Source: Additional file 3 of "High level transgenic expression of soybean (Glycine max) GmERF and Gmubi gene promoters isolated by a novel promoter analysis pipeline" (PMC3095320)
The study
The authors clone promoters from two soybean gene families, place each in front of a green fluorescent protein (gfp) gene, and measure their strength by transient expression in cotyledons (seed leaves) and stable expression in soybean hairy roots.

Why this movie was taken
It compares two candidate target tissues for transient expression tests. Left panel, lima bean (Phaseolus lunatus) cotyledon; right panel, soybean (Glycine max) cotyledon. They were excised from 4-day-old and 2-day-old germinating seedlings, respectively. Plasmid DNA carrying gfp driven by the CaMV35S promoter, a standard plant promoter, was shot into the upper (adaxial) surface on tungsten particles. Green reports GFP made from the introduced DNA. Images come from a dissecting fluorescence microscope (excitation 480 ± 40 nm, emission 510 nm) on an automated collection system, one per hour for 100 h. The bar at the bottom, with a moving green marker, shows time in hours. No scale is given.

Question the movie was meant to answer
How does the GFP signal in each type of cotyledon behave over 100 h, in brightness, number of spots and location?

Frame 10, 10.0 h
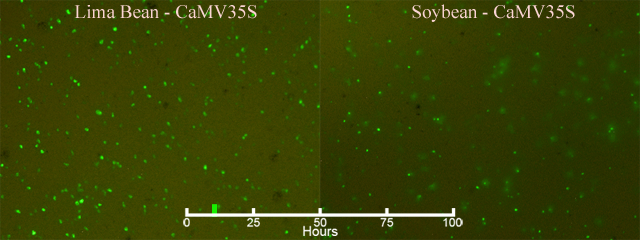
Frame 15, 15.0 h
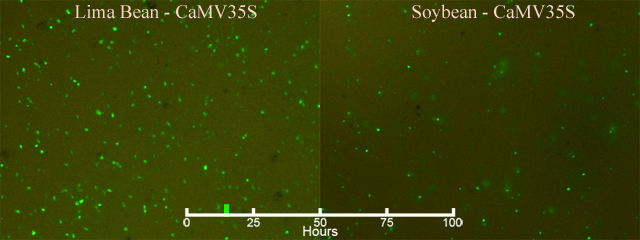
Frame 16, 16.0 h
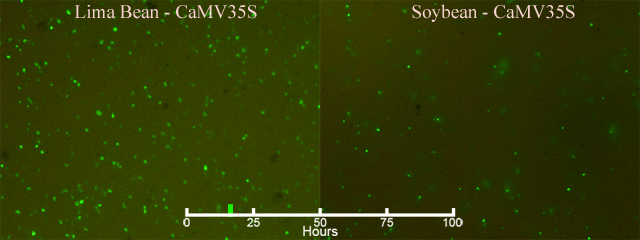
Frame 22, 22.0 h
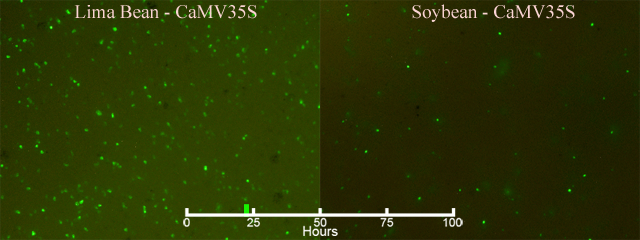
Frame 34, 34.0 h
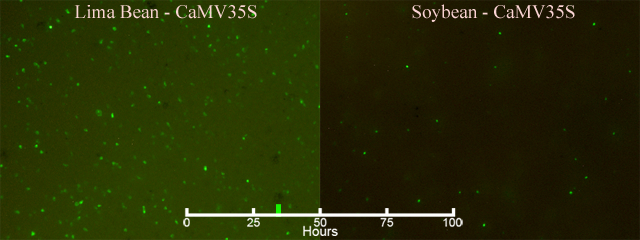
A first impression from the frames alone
Soybean's earliest expressers turn from sharp points into spreading glows that then vanish. Seen: from 3-4 h many first-lit soybean points become soft halos. Between 6 and 10 h their centres dim while the surround still rises. The halos then flatten and are mostly gone by 34 h. Sharp points lie next to halos in the same frames, and lima bean under the same promoter shows nothing comparable, so a general focus shift is not enough. Inference: GFP leaves its source by plasmodesmata (young, 2-day tissue may be more open), by leakage from particle-wounded cells, or by filling a larger or deeper cell. The quick loss would fit dilution into many cells or quenching in acidic wall space. If symplastic, a simple bombardment assay would be reporting a tissue- or age-specific difference in cell-to-cell coupling.

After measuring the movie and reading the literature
GFP spreads from shot soybean cells, then vanishes
In one soybean seed leaf, about half of the measured cells made to glow green (46 of 96) widened into soft halos within hours and then faded, against 2 of 77 in lima bean; the source paper already reports this and attributes it to GFP moving into neighbouring cells.

When DNA for a small, freely diffusing protein is shot into one plant cell, the protein either stays put or passes to neighbours. This movie shows both outcomes, in one cotyledon of each species. In soybean, 46 of 96 measured spots widened steadily between 3 and 11 h, against 2 of 77 in lima bean; at matched brightness the counts were 34 of 61 and 1 of 49. In the 21 clearest halos the centre peaked at about 6 h and the surround at about 12 h, the surround later in every one. Soybean spot counts then fell from 106 at 5 h to 18 at 34 h.

A general loss of focus is excluded, because 28 soybean spots stayed sharp in the same frames. Several parts of the first reader's description need narrowing. Only 9 of 21 halos individually dimmed at the centre while brightening around it between 6 and 10 h. Early lighting does not predict spreading, since 35 of 43 points still present at 20 h were also lit by 6 h. The bias away from lima bean is not significant (p=0.11).

What the movie cannot show is the route. No viability dye, plasmodesmatal block or anchored GFP is available. The paper supplies the nearest evidence: in its confocal example one bright soybean cell has seven marked dim neighbours, with GFP in their cytoplasm and nuclei, and a larger fusion stays longer in the target cell but is also dimmer. Symplastic movement is the best inference, about 80%. Leakage is less likely, about 12%, though 16% of spreaders widened in one large step. Dilution alone does not explain the disappearance: even a 15 px aperture lost more than half its signal from 10 to 30 h (18 halos). 35S-driven GFP declines in lima bean too, more slowly (Fig 4).

The finding is not new. The source paper reports GFP diffusion into surrounding soybean cells, cites this movie, contrasts lima bean and tests protein size. Symplastic movement of free GFP in young tissue is well established. What is left is a description of variability: 43 spreading, 28 sharp and 18 intermediate among 89 fully tracked soybean spots. It comes from one field, does not split into clean classes and may reflect cell type. A useful test would be co-bombardment of a cell-bound red marker with free GFP, with cell identity and depth recorded by confocal microscopy.

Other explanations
1. Focus or depth, about 5% as main cause: a global focus shift is excluded by 28 spots staying sharp in the same frames; scatter from deep cells may add softness but Fig 3 resolves separate labelled neighbours. 2. Leakage from wounded cells, about 12%: the paper places GFP in neighbours' cytoplasm and nuclei, against wall filling, and most widening is gradual, but leakage with uptake or a minority of dying cells (16% step-like) is not excluded without a viability dye. 3. Filling of one large cell, about 1%: soybean cells are the smaller ones and several are labelled. 4. Independently transformed neighbours, about 2%: single points widen smoothly, though clustered hits add to the largest glow. 5. For the later loss: acid quenching in walls is untested and unlikely given the intracellular signal; turnover, expression decline or cell death is a probable contributor. Fig 4 shows 35S-driven GFP also declines in lima bean after about 15-20 h, so some decline is ordinary.

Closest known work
PMC3095320 (source paper, opened): same movie, same observation and explanation, with confocal and fusion tests. What is left is only per-spot kinetics and cell-to-cell variation. PMC8194063 (opened, passages): free and larger tandem GFPs move between Arabidopsis embryo cells within size limits that tighten with development; stable promoters, no bombardment or legume cotyledon. It cites Kim et al. 2005 on embryos and seedlings, not opened. PMC3925825 (opened, passages): review, free GFP diffuses symplastically and callose restricts it. PMC6249969 (opened, passages): callose loss raises the size limit in Arabidopsis seedlings, by dye injection. PMC6757080 (search result only): tracing in soybean endosperm, a different tissue.

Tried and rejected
Global focus change or drift (coexisting sharp spots, small early drift). Saturation and repeated frames. Brightness difference between species (matched test). Dilution as the only cause of loss (large-aperture signal also falls). Left-right bias (p=0.11). Two discrete cell classes (not supported). A distinct late-lit sharp population: 14 of 35 by fixed position, but 8 of 43 first seen at 7-9 h and only 3 at 9 h when tracked. 'First-lit cells spread' as a rule (35 of 43 survivors at 20 h were also early). Literature searches found no closer bombarded-legume case.

